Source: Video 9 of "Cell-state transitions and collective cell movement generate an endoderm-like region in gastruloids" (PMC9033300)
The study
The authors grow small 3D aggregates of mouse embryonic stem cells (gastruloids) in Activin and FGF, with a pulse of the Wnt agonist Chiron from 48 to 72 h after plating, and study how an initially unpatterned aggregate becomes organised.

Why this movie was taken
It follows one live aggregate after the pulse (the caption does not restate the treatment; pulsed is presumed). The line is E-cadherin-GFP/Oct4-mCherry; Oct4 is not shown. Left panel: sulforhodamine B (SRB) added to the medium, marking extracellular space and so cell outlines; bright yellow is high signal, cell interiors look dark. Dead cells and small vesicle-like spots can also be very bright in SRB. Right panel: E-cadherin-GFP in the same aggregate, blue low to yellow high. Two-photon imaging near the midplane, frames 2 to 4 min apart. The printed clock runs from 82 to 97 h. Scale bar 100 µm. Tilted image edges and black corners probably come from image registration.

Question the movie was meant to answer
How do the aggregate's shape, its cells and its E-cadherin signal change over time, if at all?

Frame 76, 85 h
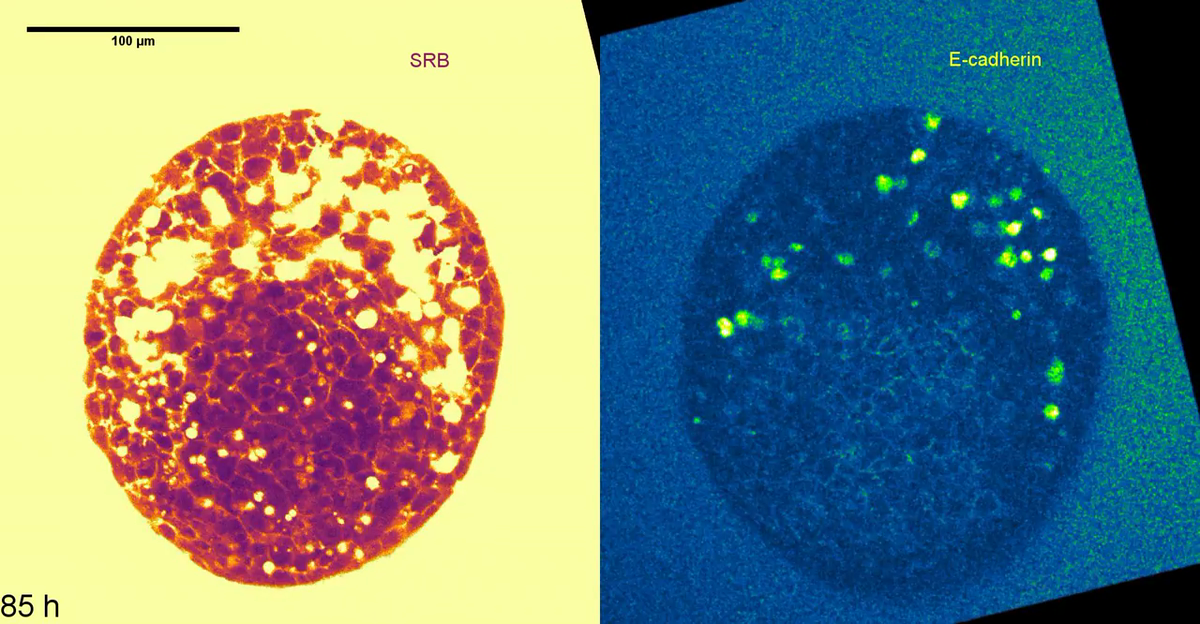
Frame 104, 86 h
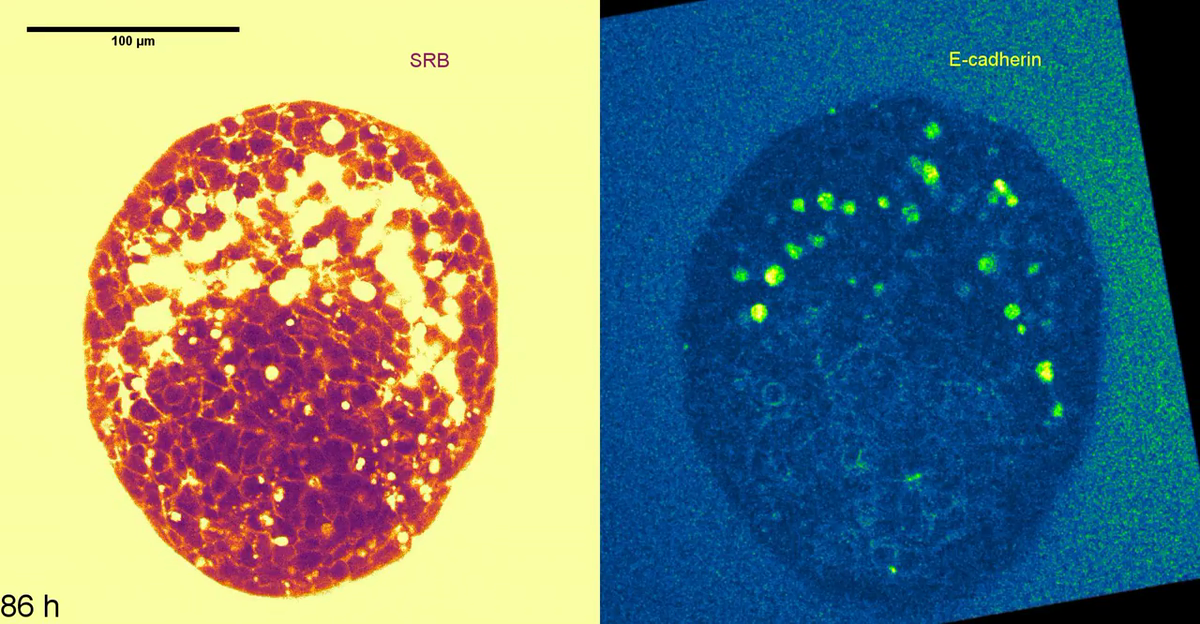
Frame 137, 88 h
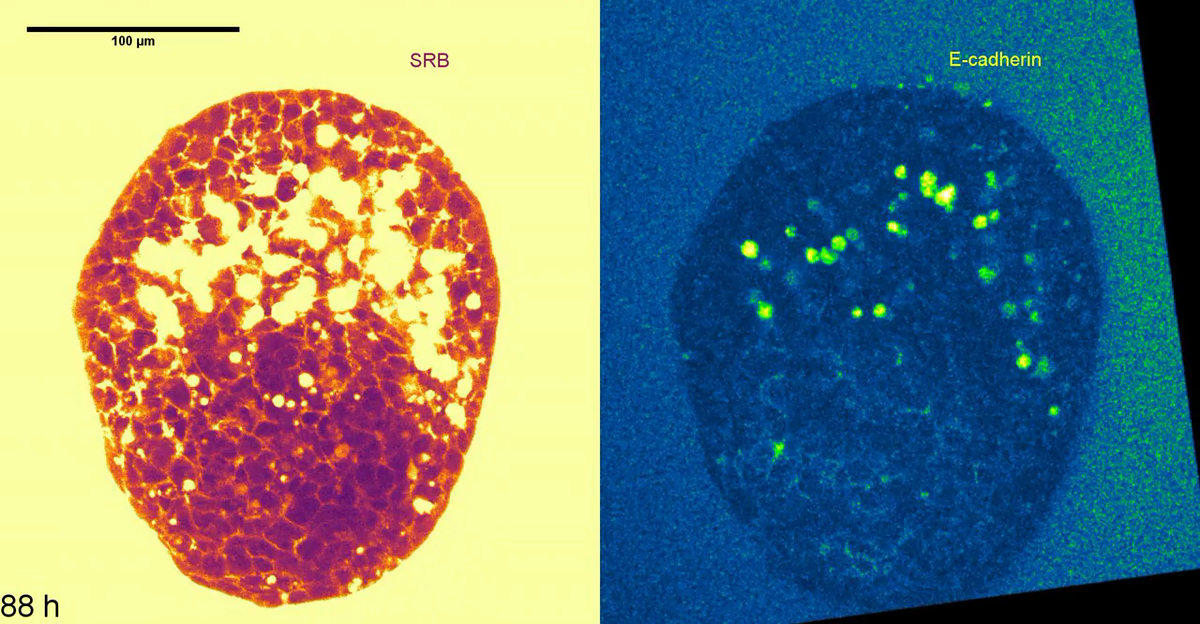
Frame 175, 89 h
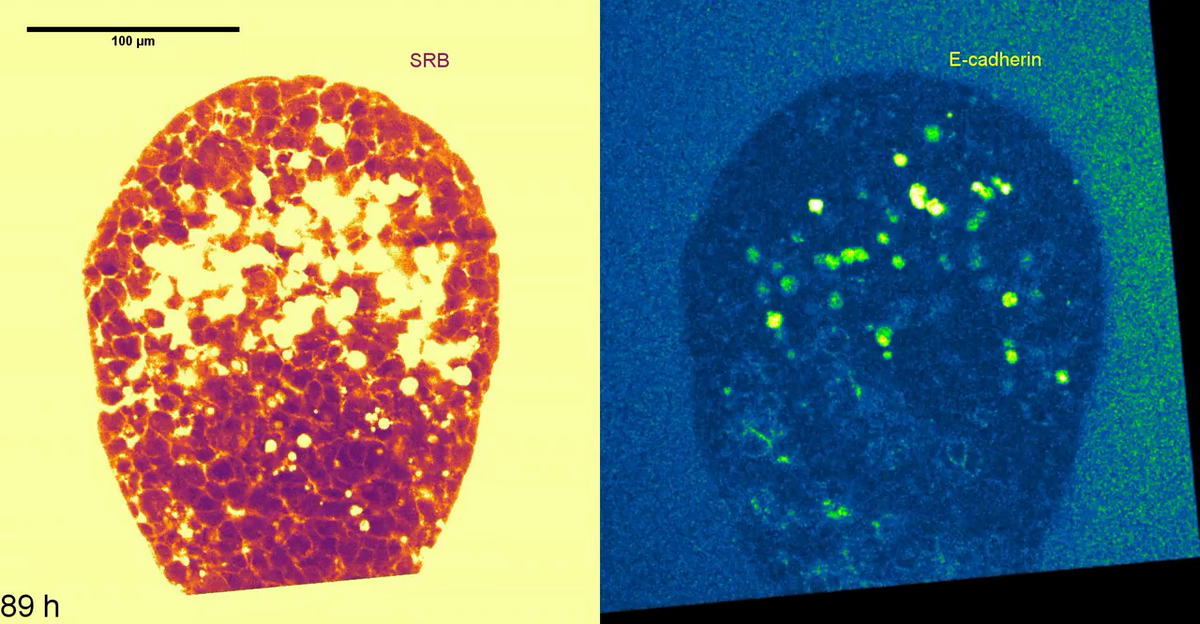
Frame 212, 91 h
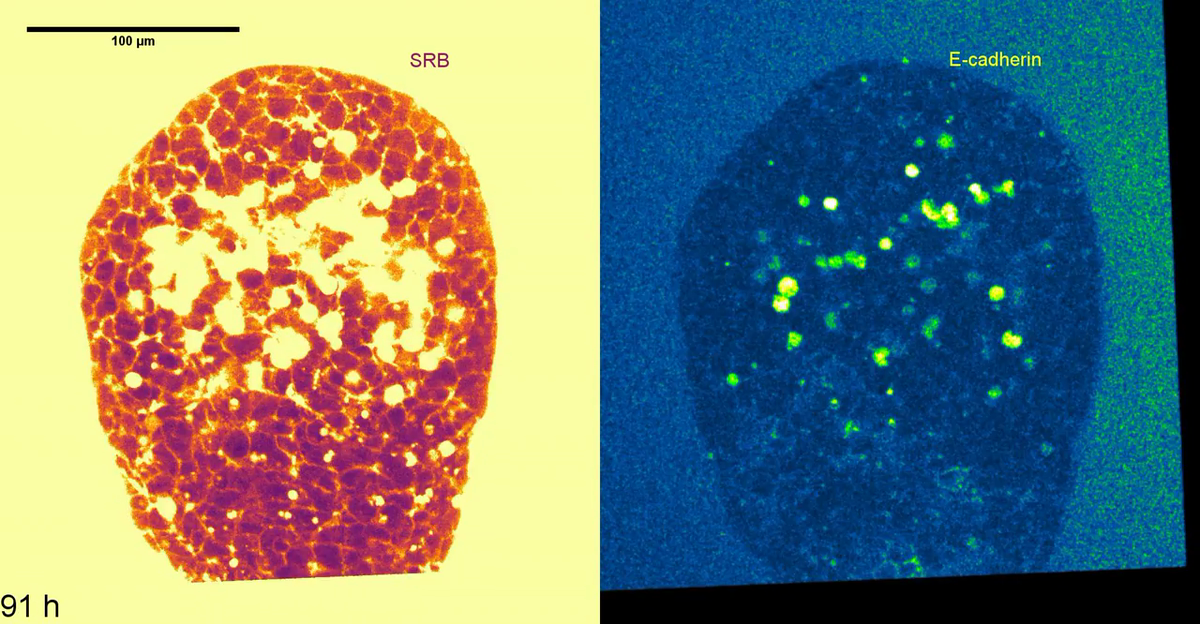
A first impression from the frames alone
Long-lived fountain-like circulation: core streams to the compact pole while flanks return toward the loose pole. Frames: from about 84 h midline core cells move toward the compact pole while flank cells move the opposite way. The core stream peaks near 88-89 h and the opposed motion is nearly gone by 95 h. Established knowledge: surface-tension gradients drive recirculating flow in fluids, and similar flows have been proposed for gastruloids. Inference: if the flow is tension-driven, its direction places the higher surface tension at the loose, E-cadherin-poor pole. Active crawling or intercalation of core cells could give the same pattern, so the direction makes the cause testable.

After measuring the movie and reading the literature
Core cells stream tipward while edge cells return
In this one mouse stem-cell aggregate, cells in the middle move toward the forming tip while cells at the edge move back for a few hours, a circulation the source paper already reports and plots.

As this gastruloid leaves its round stage, cells in its middle travel toward the compact end, while cells along both edges travel back toward the loose end. The first reader saw this from stills, and tracking the dye texture confirms it in this one aggregate and plane.

What causes it is untested. Surface tension, forces and three-dimensional motion cannot be measured in these movies.

In 5 of 7 time blocks between 84.3 and 88.2 h the core moved forward and both flanks moved back by more than 2 µm/h. The core-flank difference exceeded twice its approximate error in all 15 blocks from 84.3 to 93.5 h. Its strongest direction lay within 15 degrees of the compact-loose axis in 12 of 12 blocks from 84.3 to 91.5 h. A synthetic counterflow was recovered and a still control gave zero. Net flow across the section was near zero for frames 61-134 if axisymmetry is assumed, which favours a closed roll.

Some measurements narrow this. The earliest block, at 82.3 h, has the opposite sign. After about 88 h the compact part moves down mostly as a block with slower edges, and the tip leaves the field after about frame 137. The clear counterflow is thus shorter than the reader's frames 59-304.

The same core-flank shear is clear in 3 of 5 sister movies (8, 12, 13), partial in Video 14 and undecided in Video 10. In Videos 8, 12 and 13 the flanks rarely move back relative to the outline centroid (2 of 12 blocks), so opposition there depends on subtracting the mean motion, as the paper also does.

The reader's tension argument is sound as inference: a surface is pulled toward higher tension, here the loose pole. But a core that pushes forward by crawling or intercalation also needs a return at the edge, so direction alone does not identify the cause.

The finding is not new. The source paper states that cells flow toward the future tip and that E-cadherin-negative cells flow backward at the periphery, citing Videos 8-10. Figure 4A-B plots it, 4D draws it, and Figure 4-figure supplement 1 reports it only after the pulse. Figure 3 adds no flow data. The tension-driven reading is in print by title, as Gsell and colleagues (Nat. Phys. 2025), cited in papers I opened; I did not open it. A modelling paper already sets it against crawling. What remains is a time course in one aggregate.

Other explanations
1. Active crawling or intercalation in the core with passive return at the edge: fits the same kinematics, not excluded; 0.4 as main driver. PMC10866519 raises it.
2. Translation or rotation artefact of registration: against, the difference ignores translation, rigid motion was fitted out, and 12 of 12 blocks align with the axis; 0.03.
3. Out-of-plane drift or focus change: against, median correlation peaks are 0.56-0.78 in this movie, net flow is near zero and 3 of 5 sister movies agree in shear; one plane cannot exclude it; 0.08.
4. Elongation with slower edges and no closed roll: against at 84.9-87.6 h, when both flanks move back. For it: net flow of +4.3 to +4.9 in the compact part at frames 151-209, so it probably describes the later period there.

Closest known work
Nearest: PMC9033300 (source, opened): same flow, direction, method type and movie series. Left as new: only the hour-by-hour time course in this one aggregate.
PMC10866519 (opened): cites Hashmi 2022 and Gsell 2023 as explaining symmetry breaking by flows driven by surface tension heterogeneity, and asks whether crawling-based convergent extension could give the rotational flows: the reader's two causes.
PMC13197165 (opened): same lab; says mid-plane two-photon flow analysis led to biophysical models of symmetry breaking and elongation (Gsell 2023).
PMC13752376 (opened): cites Gsell et al., 'Marangoni-like tissue flows enhance symmetry breaking of embryonic organoids', Nat. Phys. 21, 644-653 (2025). That paper was not found by the search and not opened, so its sign of the tension difference was not checked.

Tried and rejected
Outline-centroid frame: unstable before 85 h because bright edge debris breaks the mask, and invalid once the tip is cropped; its adverse sister-movie counts are reported above. The reversed sign at 82.3 h survives removing rigid motion (-7.0) but is not seen in the averaged profiles of frames 7-44; left unexplained. My earlier '4 of 5 movies' is narrowed to 3 clear and 1 partial, because the direction control showed high off-axis values in Video 14. Video 10 was too noisy (up to a third of vectors rejected). The first multi-movie run returned nothing. Output of a check was cut within Video 10, so its last blocks were not read. The radial profile was not used to choose a driver, since both drivers allow it.

